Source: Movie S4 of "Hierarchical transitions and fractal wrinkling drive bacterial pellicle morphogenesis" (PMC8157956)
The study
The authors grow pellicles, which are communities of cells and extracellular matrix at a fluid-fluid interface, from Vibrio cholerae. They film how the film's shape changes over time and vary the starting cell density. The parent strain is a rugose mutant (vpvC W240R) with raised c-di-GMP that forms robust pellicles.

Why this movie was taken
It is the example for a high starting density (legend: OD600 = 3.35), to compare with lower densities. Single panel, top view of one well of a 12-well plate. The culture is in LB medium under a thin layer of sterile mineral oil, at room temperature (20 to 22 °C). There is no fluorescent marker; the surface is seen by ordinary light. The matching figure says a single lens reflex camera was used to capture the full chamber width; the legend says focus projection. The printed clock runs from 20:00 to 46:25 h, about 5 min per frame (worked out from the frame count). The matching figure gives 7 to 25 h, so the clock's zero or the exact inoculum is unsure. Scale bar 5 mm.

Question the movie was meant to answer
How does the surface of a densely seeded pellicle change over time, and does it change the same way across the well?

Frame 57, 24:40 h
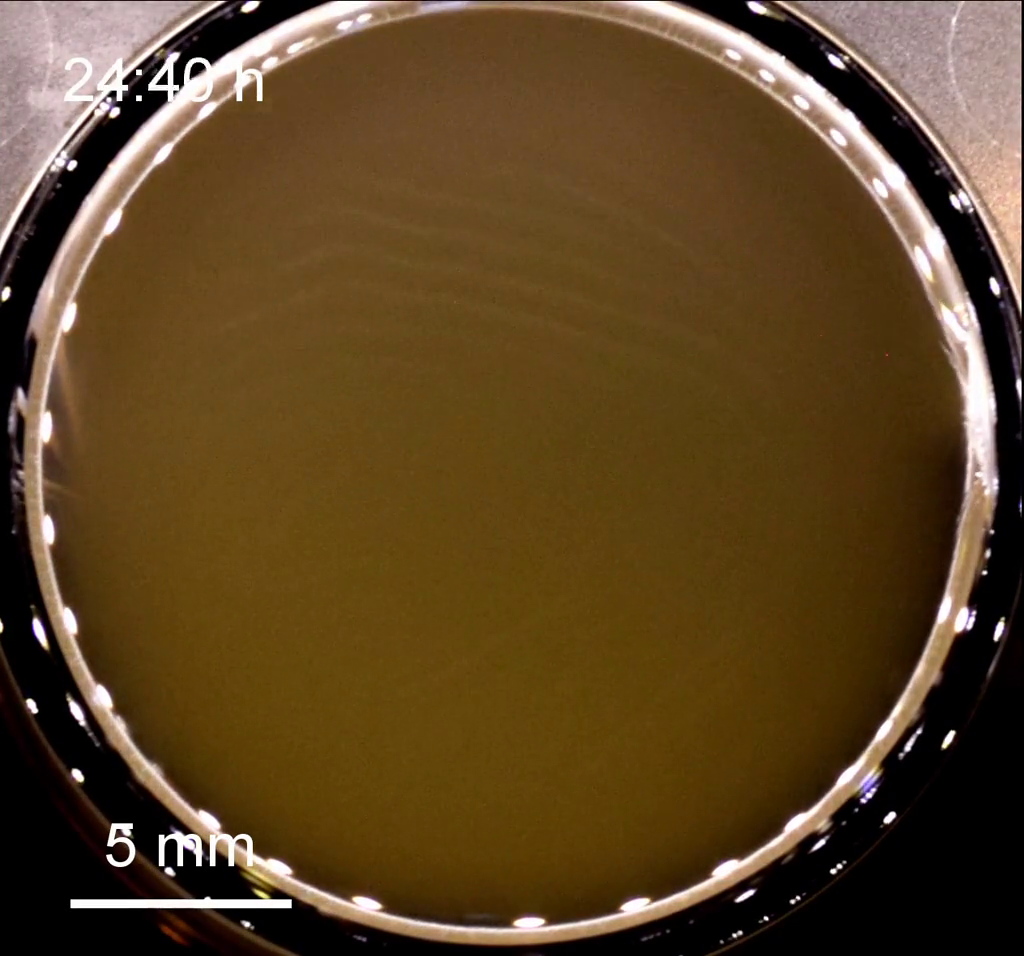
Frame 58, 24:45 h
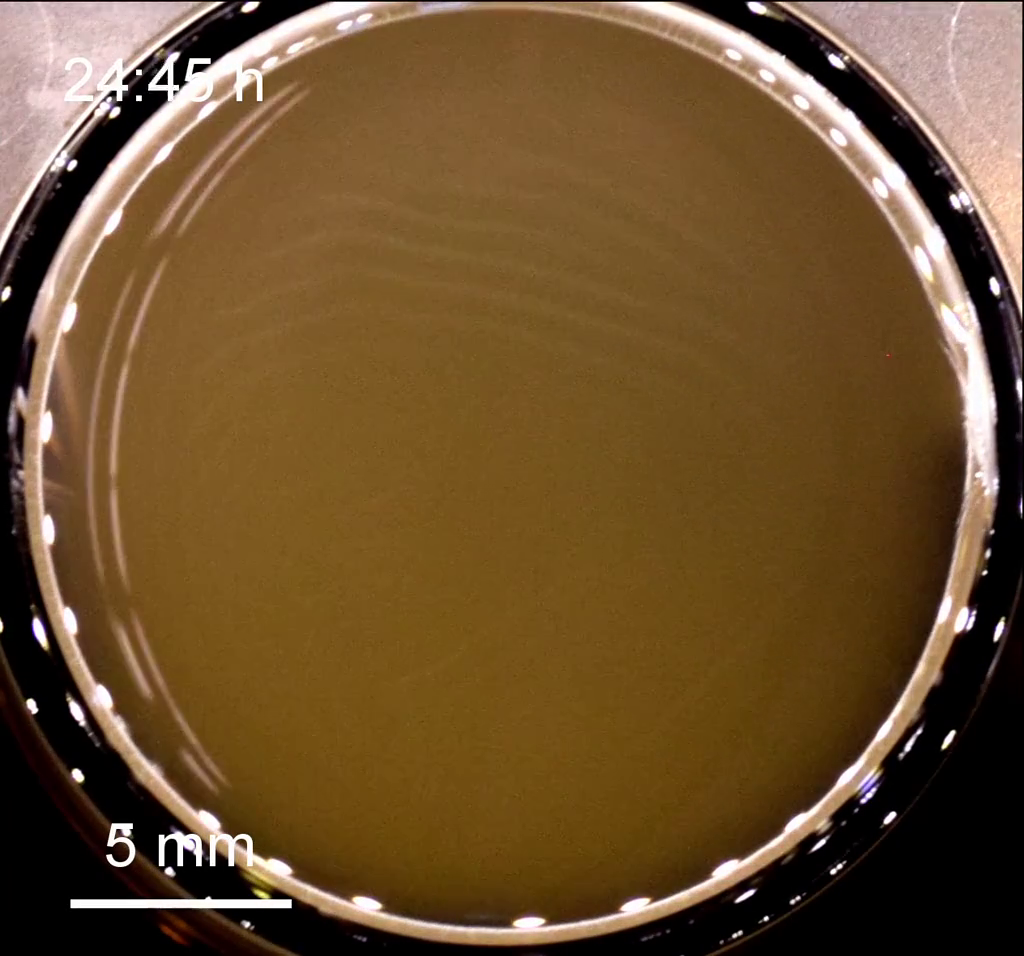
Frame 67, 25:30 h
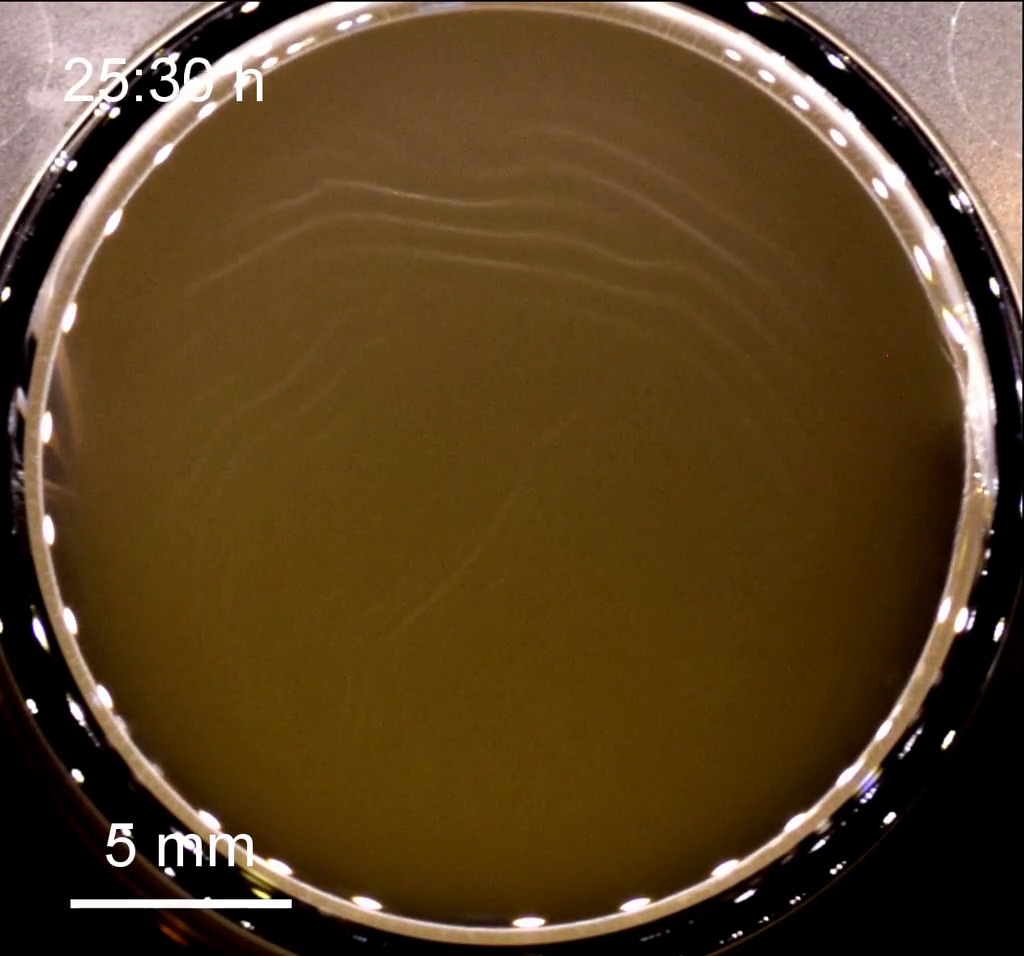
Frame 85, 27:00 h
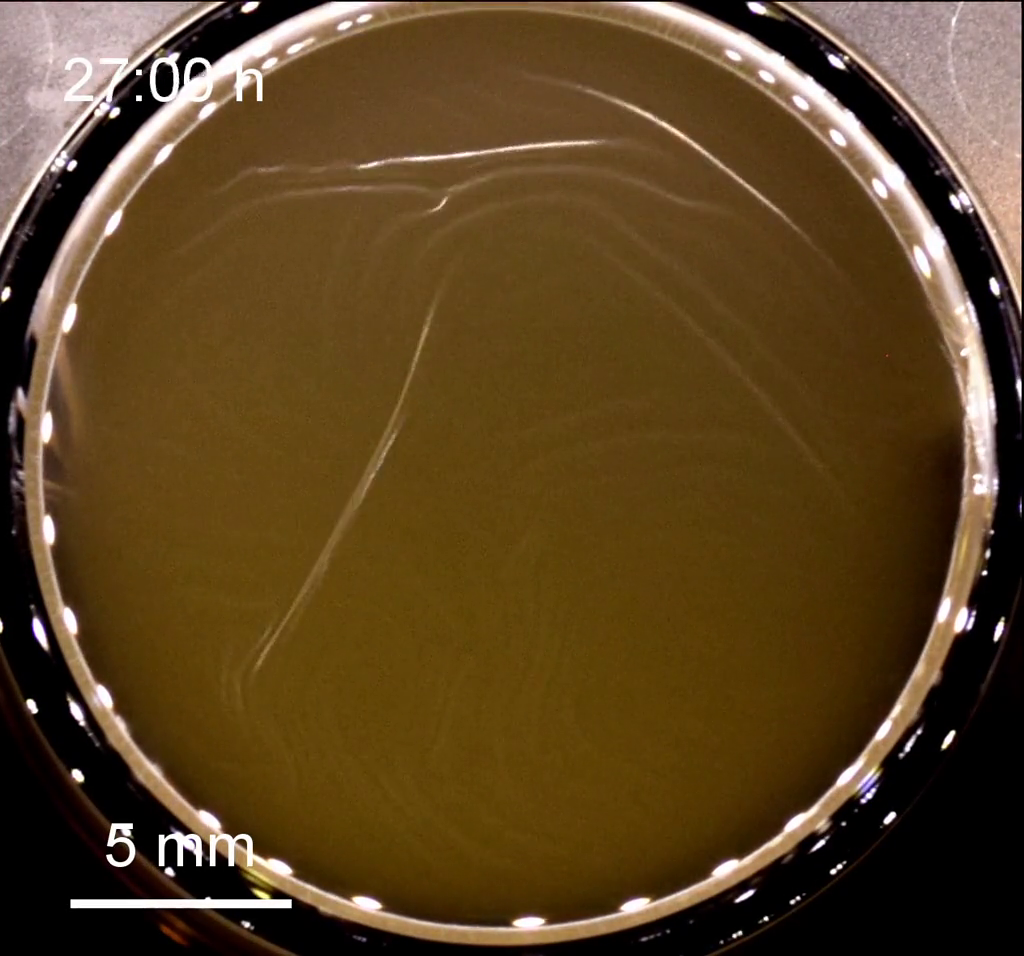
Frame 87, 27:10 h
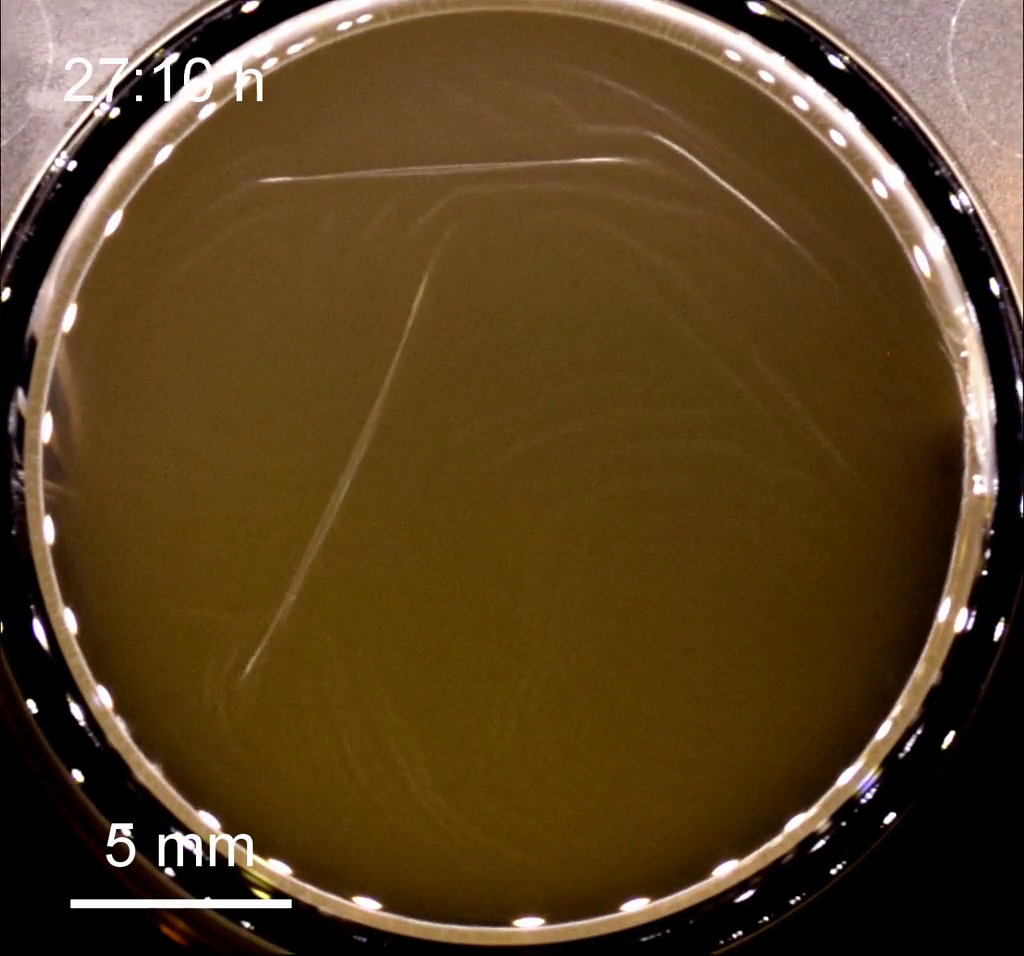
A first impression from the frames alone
The young film appears to diverge: wrinkles move outward on several sides, but no gap opens in the centre. Seen: crests in the first-buckled half move toward their nearby wall at about 0.25 to 0.4 mm per 5 min, though the direction is only secure once single crests can be followed. The central ridge moves several millimetres toward one flank, and the nested curves opposite also creep outward. The film stays continuous. Inference: real material motion at about 3 mm/h in a well roughly 10 mm in radius needs a large source of area in the middle and a sink at the wall. Growth, stretching, recruitment of cells from the liquid or a film climbing the wall could supply these. Otherwise the crests are a phase wave over nearly still material. The single long fold that shifts favours transport. The background does not mention this motion.

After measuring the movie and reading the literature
Wrinkles drift toward the walls, then lock
In one densely seeded Vibrio cholerae surface film, early wrinkles and one long fold travel millimetres toward the nearest wall in every part of the well that could be read, then stop; whether the film itself moves, or only its wrinkle pattern, cannot be told from this movie.

The test that would decide the mechanism, tracers bound to the film, cannot be run on this movie, and following film texture apart from wrinkles found nothing usable. What follows is about pattern motion in one well.

That motion is real. The rim is steady, yet wrinkles and a fold travel millimetres. Motion is outward in four of four readable sectors; lower right could not be read and lower left is weak. The upper wrinkles, 0.7-0.8 mm apart, slow from about 4-5 to about 3 mm/h by frame 77. Patch matching supports upward motion in 38 of 42 patches in frames 65-75 but only 24 of 49 in frames 51-63, where wrinkles step about half a wavelength. Early direction, and so early speed, is inferred.

The central ridge is the cleanest case because a single line cannot alias. It moves 5.3 mm toward the left wall, turns about 20 degrees and decelerates to rest. It is also the exception: of three long folds read as single lines, the other two shift only 0.3-0.4 mm, one slightly inward.

In about frames 87-99, crests in the middle move up while those near the bottom move down. This excludes a one-way drift then. Earlier, an upward translation explains the data nearly as well as divergence, and one early fit gives negative divergence. So the divergence is a later event, not shown for the whole period.

Does material move? Sliding film (about 45%) is favoured by a fold that keeps its identity over millimetres. Pattern drift over still film (about 40%) is favoured by an upper wrinkle packet that moves at about a third of its crest speed, and by the lack of visible pile-up. If film slides, ordinary growth looks too slow: specks in the two lower-density films spread at no more than 0.02-0.03 per hour, against a fitted 0.16-0.44 here. Those movies were registered and differ in density, so they test spreading only. Climbing, flow below the film and recruitment are untested; the rim is ambiguous.

The paper says these wrinkles collide and become folds, and shows stills of this well. I found no outward drift, speed or divergence in the text passages read, Figs 2, 5 and S7, or the supplement text. The fold in its other crystalline well hardly shifts within the crop. The nearest independent result is a B. subtilis pellicle climbing walls at 1.3 mm/h and slowing. What is new is the measured drift and its arrest, in one well.

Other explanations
1) Pattern (phase) drift over nearly still film, about 40%. FOR: envelope slower than crests; near-static specks in S2/S3, though registered. AGAINST: one localised fold moves 5.3 mm and turns; in still film it would have to unroll on one side and re-roll on the other. The envelope may also be set by where the lamps make slopes visible: untested.
2) Wrinkle-to-fold localisation alone, about 10%; likely a contributor. FOR: paper says wrinkles collide and merge into folds; upper wrinkles end in the top fold. AGAINST: drift precedes the bright folds, and the central fold itself moves.
3) Camera or one-way drift for the whole period, <3%. Camera excluded by the rim; one-way drift excluded for about f87-99, NOT for the early period, where translation suffices.
4) Aliasing, <5% for the whole claim; it does leave direction before about f64 insecure. The single ridge cannot alias; bottom crests step 0.29 of a wavelength.
5) Lighting, <2%: flicker and brief arc reflections exist, but rim and ridge tracks are steady.

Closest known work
PMC8157956 (source, opened): same well; reports collision and wrinkle-to-fold. New here: direction, speed, deceleration and opposite motions in different sectors. 
PMC6499031 (opened): nearest independent result. B. subtilis pellicle climbs walls at 1.3 mm/h, slowing to 0.3 mm/h, probably aided by surfactin; convective rolls and plumes below. Same: mm/h pellicle motion that slows. Differs: species, air interface, side view of a climbing edge, wrinkles appear late. 
PMC5884953 (opened): vortex-like B. subtilis motion in the liquid before the pellicle; no wrinkle drift. 
PMC9561665 (opened by keyword): V. cholerae pellicle matrix; passages returned had no drift. 
PMC7912878 and PMC5736630 (search openings only): planktonic cells joining a pellicle; bacterial films at hexadecane-water. 
All 8 searches were of openly licensed papers' titles and abstracts.

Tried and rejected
Texture correlation away from wrinkles: nothing usable in f3-48 (peak c <=0.06), while the same method recovers (-1,-11) px, c 0.68, in a wrinkled patch; earlier flow is unknown, not absent. Early direction by patch matching: 24 of 49 upward, no better than chance. Lower-right tracks incoherent. Automated ridge rows at f97 and f115-121 caught other ridges and were dropped. Brightest-line readings of the upper-right fold, lower folds and mid fold before f103 switch between crests and were not used as motion. Crest linker has a built-in upward guess. Full fit at f58-66 gave negative divergence, -0.21/h. Rim does not settle climbing.

